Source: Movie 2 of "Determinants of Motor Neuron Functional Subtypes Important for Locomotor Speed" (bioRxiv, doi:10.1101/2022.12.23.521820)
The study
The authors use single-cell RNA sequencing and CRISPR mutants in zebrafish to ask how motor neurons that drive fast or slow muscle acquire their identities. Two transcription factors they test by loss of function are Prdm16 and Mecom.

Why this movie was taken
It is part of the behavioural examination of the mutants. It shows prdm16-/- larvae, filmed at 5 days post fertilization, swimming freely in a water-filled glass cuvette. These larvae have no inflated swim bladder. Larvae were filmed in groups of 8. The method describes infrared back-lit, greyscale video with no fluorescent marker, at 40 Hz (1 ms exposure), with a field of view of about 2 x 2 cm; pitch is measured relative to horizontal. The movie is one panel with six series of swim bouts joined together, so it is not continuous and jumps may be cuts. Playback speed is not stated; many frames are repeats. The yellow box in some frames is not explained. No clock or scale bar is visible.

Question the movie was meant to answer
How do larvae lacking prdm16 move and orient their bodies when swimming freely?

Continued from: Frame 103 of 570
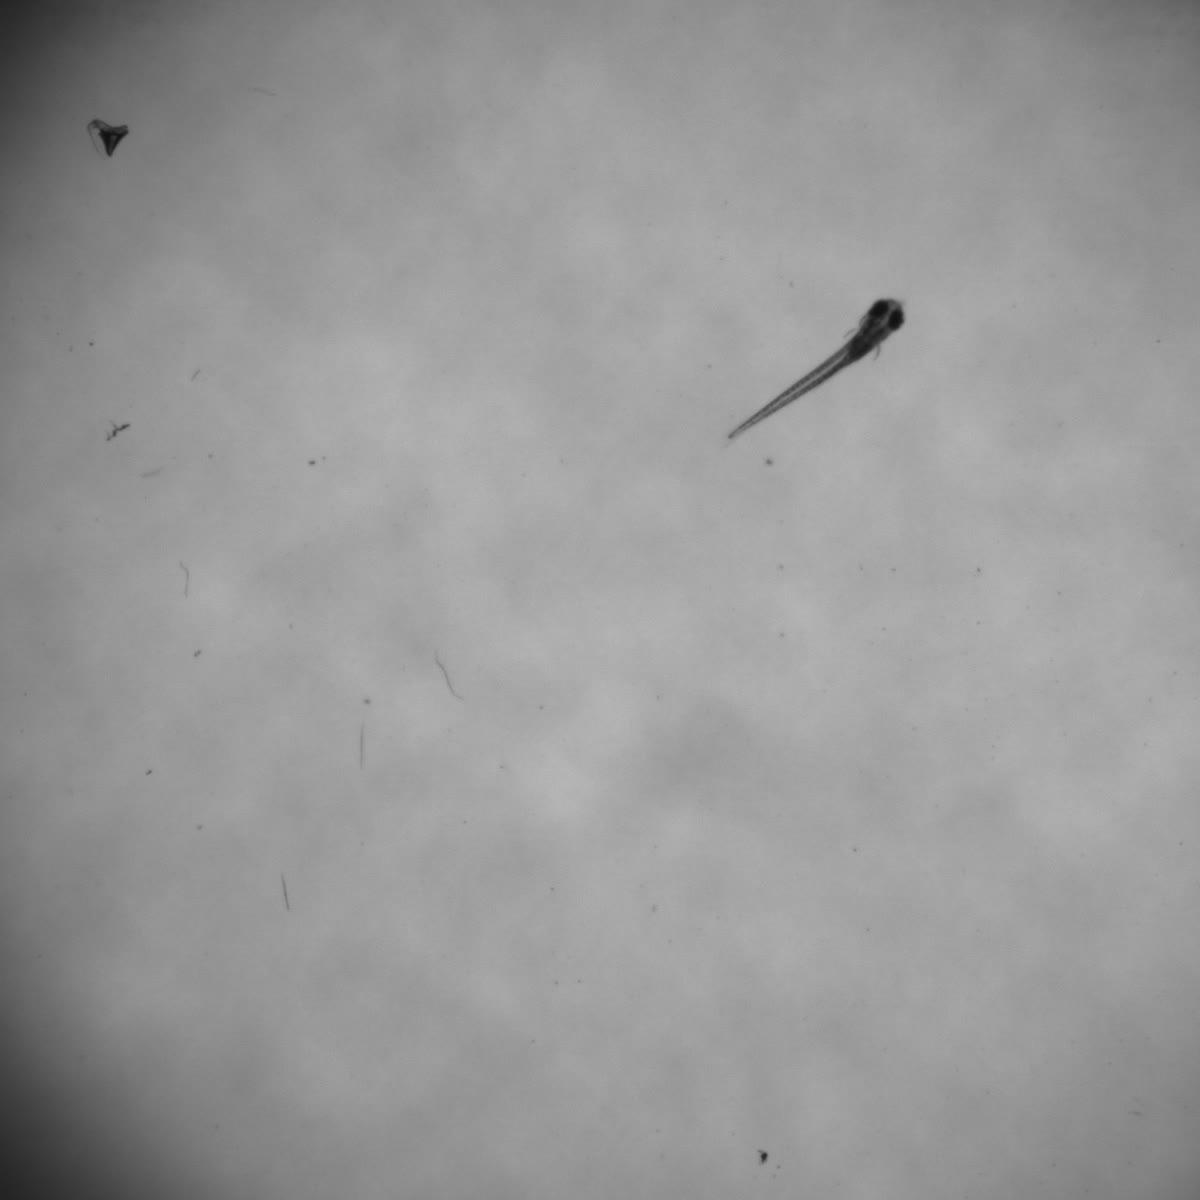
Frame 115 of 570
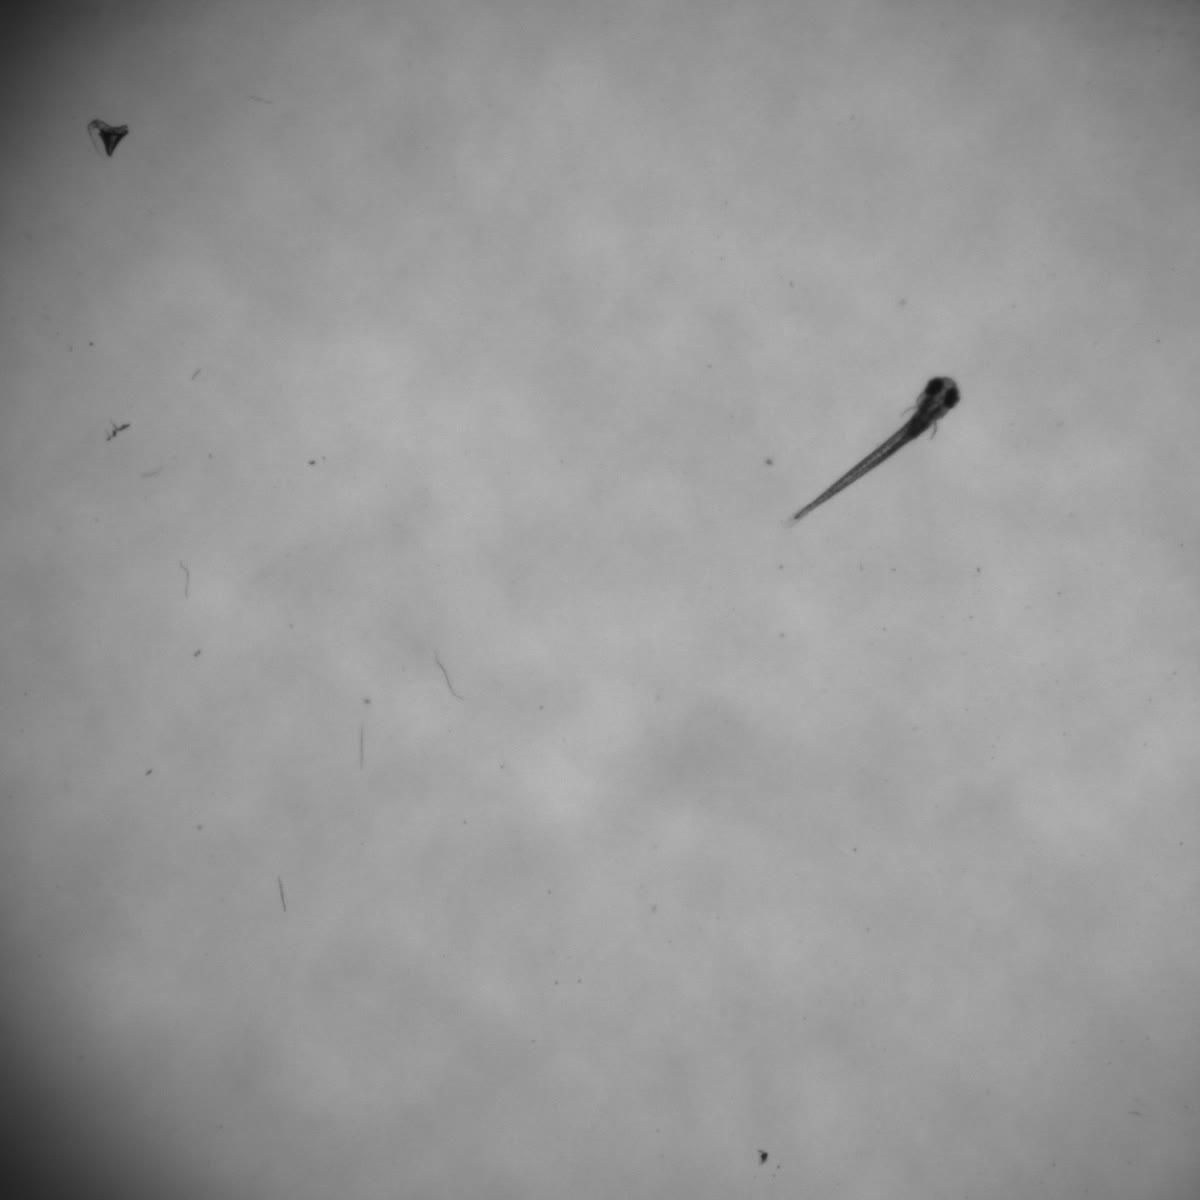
The mutant fires two more weak bouts in quick succession, each briefly slowing its fall. In the first, the caudal trunk hooks toward one side and the tip whips to the other; in the second, it bends strongly both ways. Each bout fits alternating left-right motor neuron activity, with the front trunk again bending little. The larva moves headward mainly during these beats, then drops almost straight down once the tail straightens. It ends about a quarter of a body length farther forward but a third lower, so repeated thrust still does not offset its missing buoyancy.

Pitch rises from about 38° to 45° across the first bout, then eases to about 41° after the second. Because the larva is partly rolled, with both eyes visible, a sideways bend can also tilt its long axis vertically, so this need not be active pitch control. The pectoral fins remain slightly spread without a clear stroke. Frequent weak bouts could be compensation for sinking, though altered motor recruitment remains possible.

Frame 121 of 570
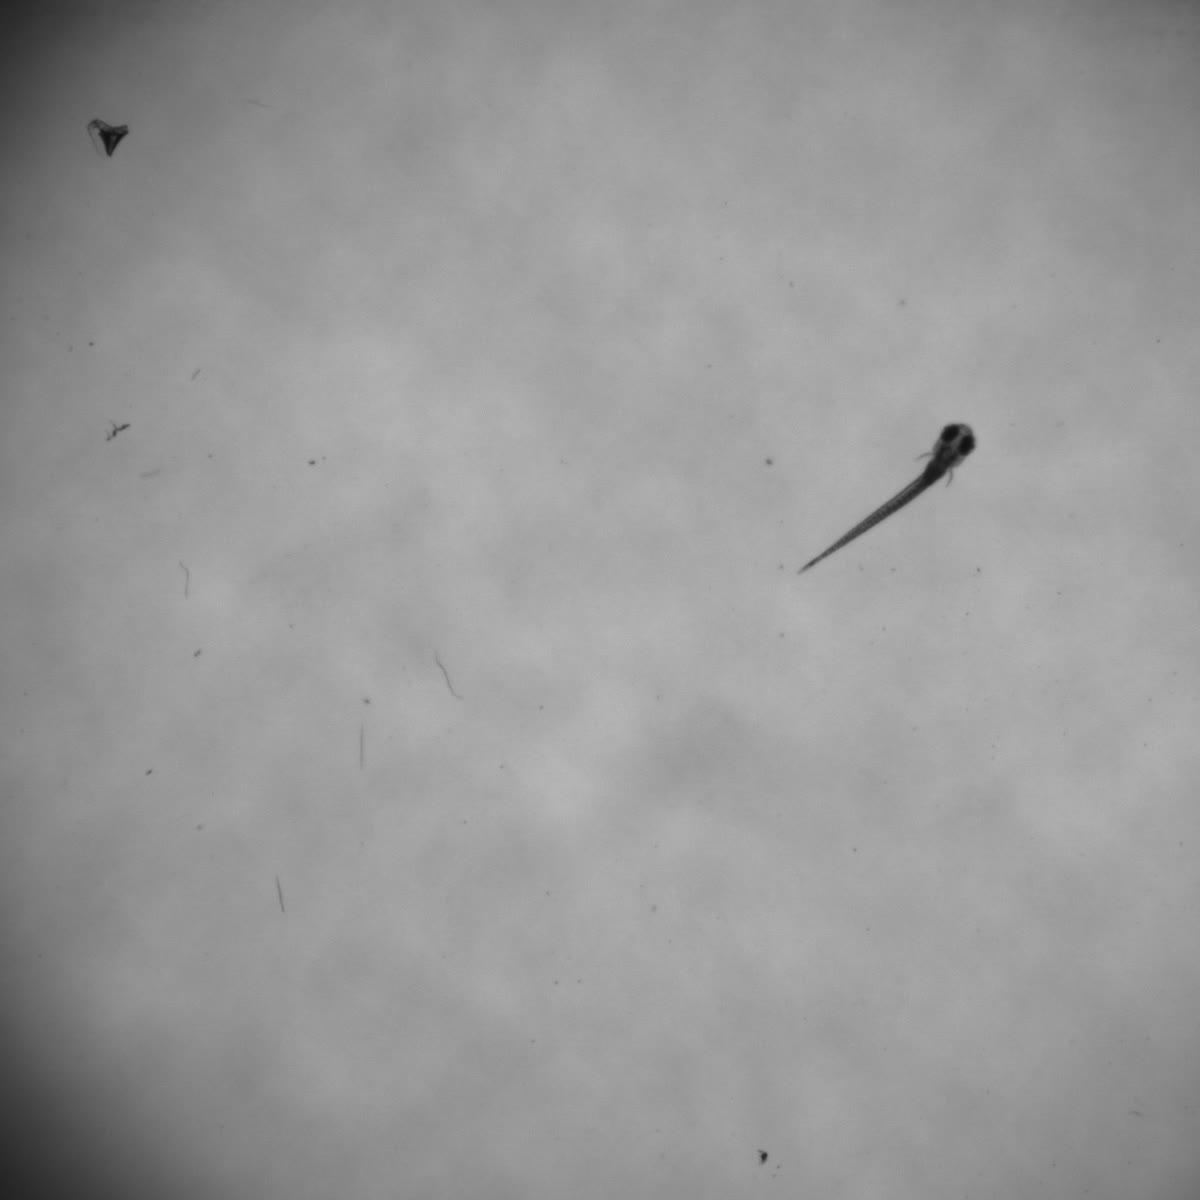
The mutant fires one more weak bout that briefly arrests its sinking but wins back no height. It first falls nearly straight with a still tail. The caudal trunk then bends, the tip hooking one way, blurring across to the other and finally recurving before it straightens. This again fits motor neuron activity alternating between sides and travelling tailward. During these beats the descent almost stops and the larva advances slightly; afterwards it sinks again, at first more slowly than before. It ends about a quarter of a body length lower and less than a tenth farther forward.

Pitch is still about 41° and the roll persists, so this bout does not right it. Its small thrust points partly upward, which would help offset its weight without bladder gas; whether that steep posture is a strategy or a balance fault remains open. Both pectoral fins stay spread without a clear stroke. My earlier remark about frequent bouts needs caution, since playback timing is unknown.

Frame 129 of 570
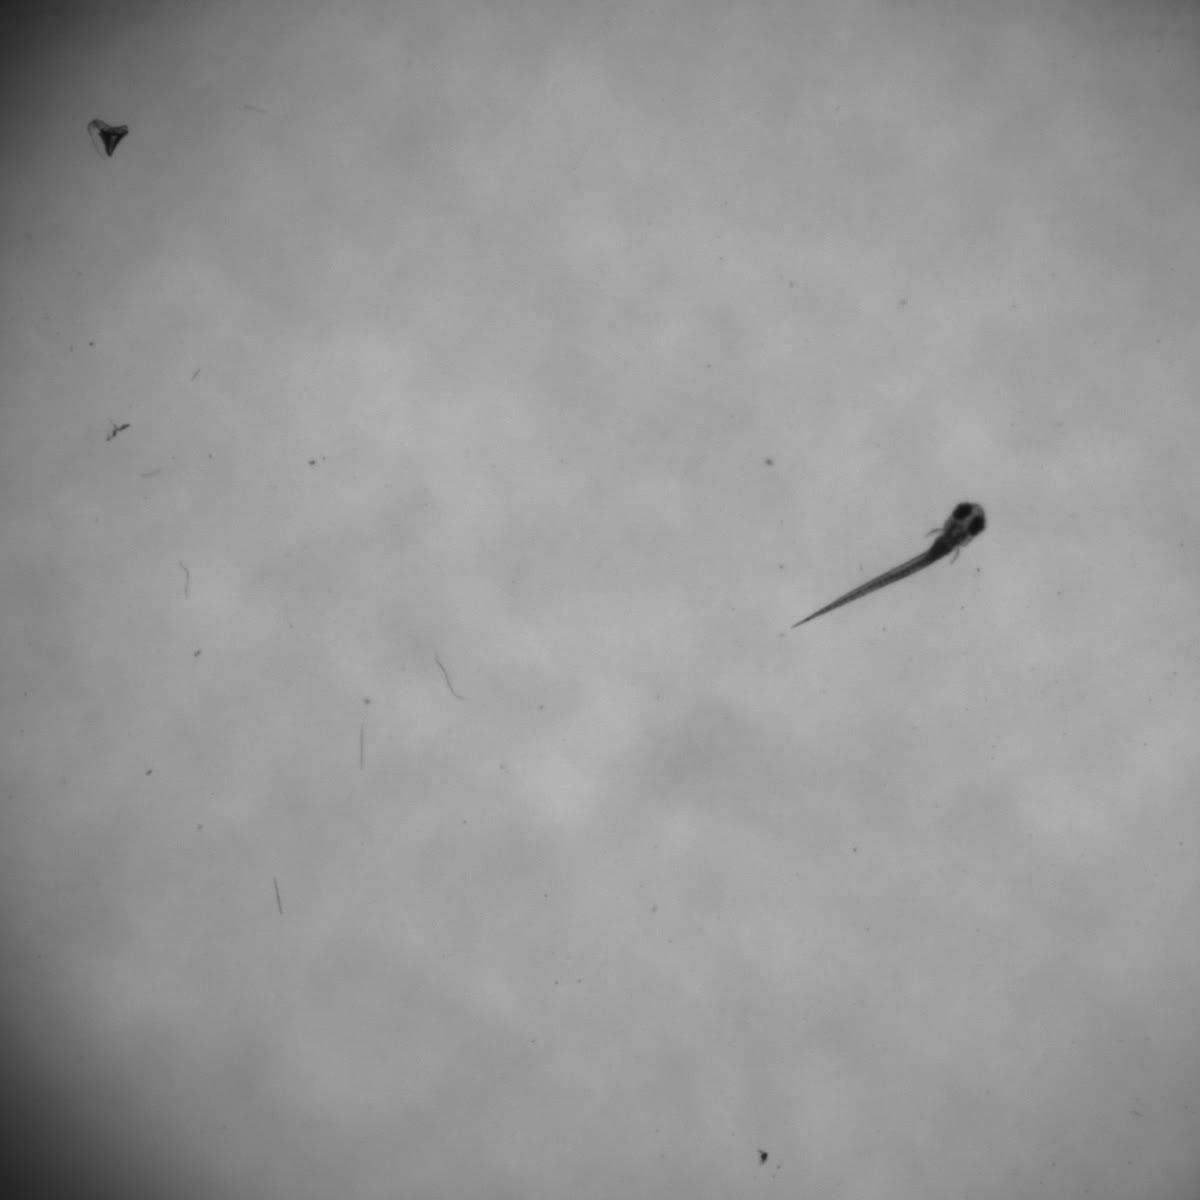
The mutant fires another weak bout that briefly halts its sinking, then tips gradually nose-down as it falls. It drops first with a still tail; the caudal trunk then bends, the tip flicks and blurs, and the larva advances slightly while holding depth. The head and front trunk bend little, again fitting alternating motor neuron activity expressed mainly in the tail. Once the tail straightens, sinking resumes, leaving the larva about a third of a body length lower.

Pitch eases from about 40° to just over 30°, mostly before and after the beats, with the head dropping faster than the tail. This is probably passive rotation, from the head's weight and drag on the tail, rather than active righting; a slight residual bend behind the head exaggerates it little, since head and trunk both tilt. The steep posture is therefore not rigidly held between bouts. The roll persists and the spread pectoral fins show no clear stroke.

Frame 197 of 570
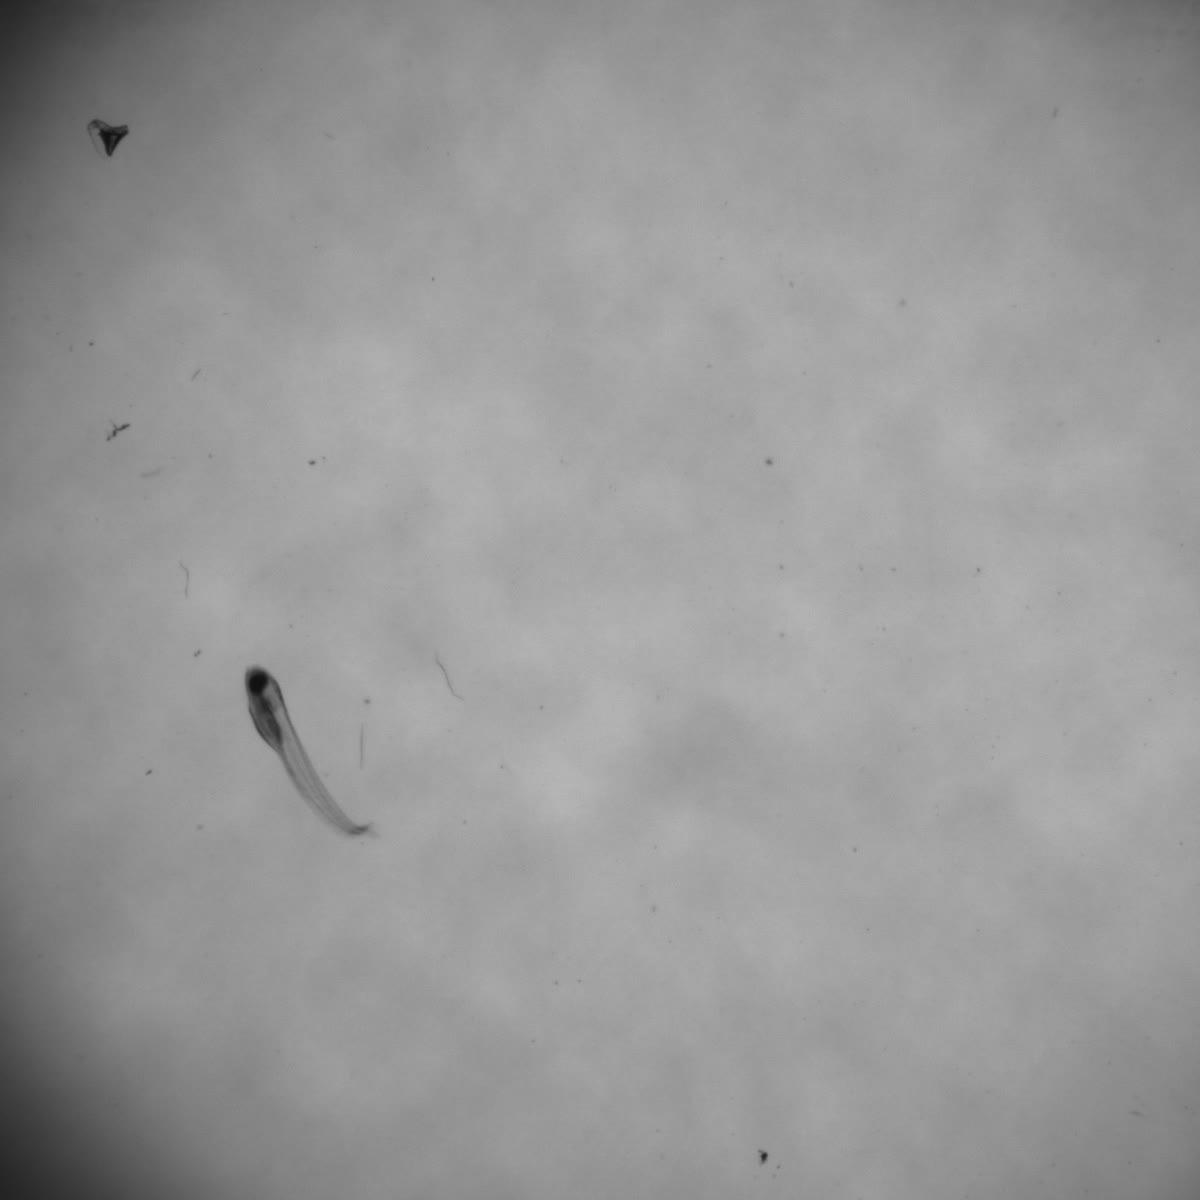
The mutant's weak bouts fail to check its long descent, and it levels out as it falls. It drops about three body lengths while advancing just under one, through eight more bouts bending mainly the caudal trunk. Each bout tips the nose up by roughly 3–10°, and during each pause the nose falls by more, so pitch steps down from about 30° to level. Other work in wild-type larvae describes the same alternation; here the nose-down drift wins. The motor neurons are therefore active but give too little lift without bladder gas. Roll is never corrected: both eyes stay in view until the larva sinks out of the bottom of the field.

A new series then shows a larva, perhaps another, pointing almost straight up with both eyes visible. It slips slightly, bends its whole trunk deeply one way and then the other, and climbs about one body length while moving nearly as far sideways. It comes out belly down with one eye visible, about 40–50° nose-up. This swim therefore combines strong thrust with a roll toward upright. Vestibular righting could contribute, but body bending and drag might too.

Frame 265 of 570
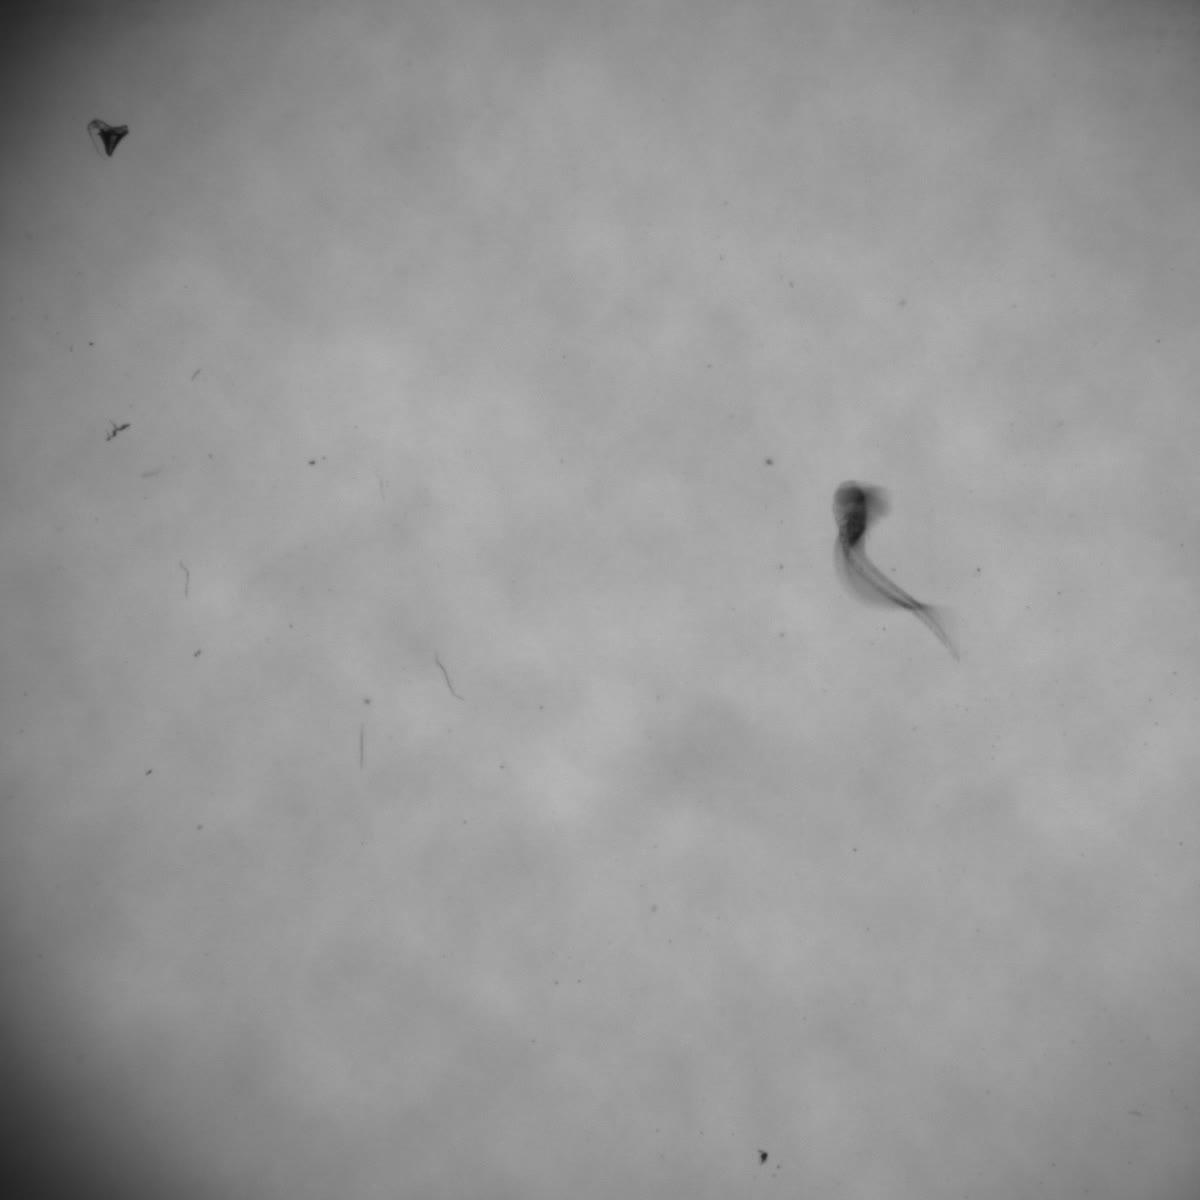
The mutant climbs strongly again, but for much of the climb its belly lies uppermost. It first gains nearly two body lengths through S-bends of trunk and tail, rolling through a brief belly-down view until the belly lies on the upper side of its steep body. Three further bouts, each with visible tail bends, lift it by about 0.5–1 body length apiece, with sinking in between, and carry it to the top. During each sink the nose falls toward horizontal by 6–17° although the larva is partly upside down, so this drift probably comes from weight and drag rather than from righting. The belly-down roll seen earlier thus did not last, fitting a weak righting response or roll torque from its own thrust.

Near the top a bout rolls it toward belly down, and it drifts from 50° to about 30° nose-up before bending sharply upward out of view. A new series then opens lower, so it may show another larva. This one is about 55° nose-up, partly belly-up, and starts a deep bend with head and trunk blurred by rapid motion. Unlike the weak tail beats, this bend recruits front trunk muscle.

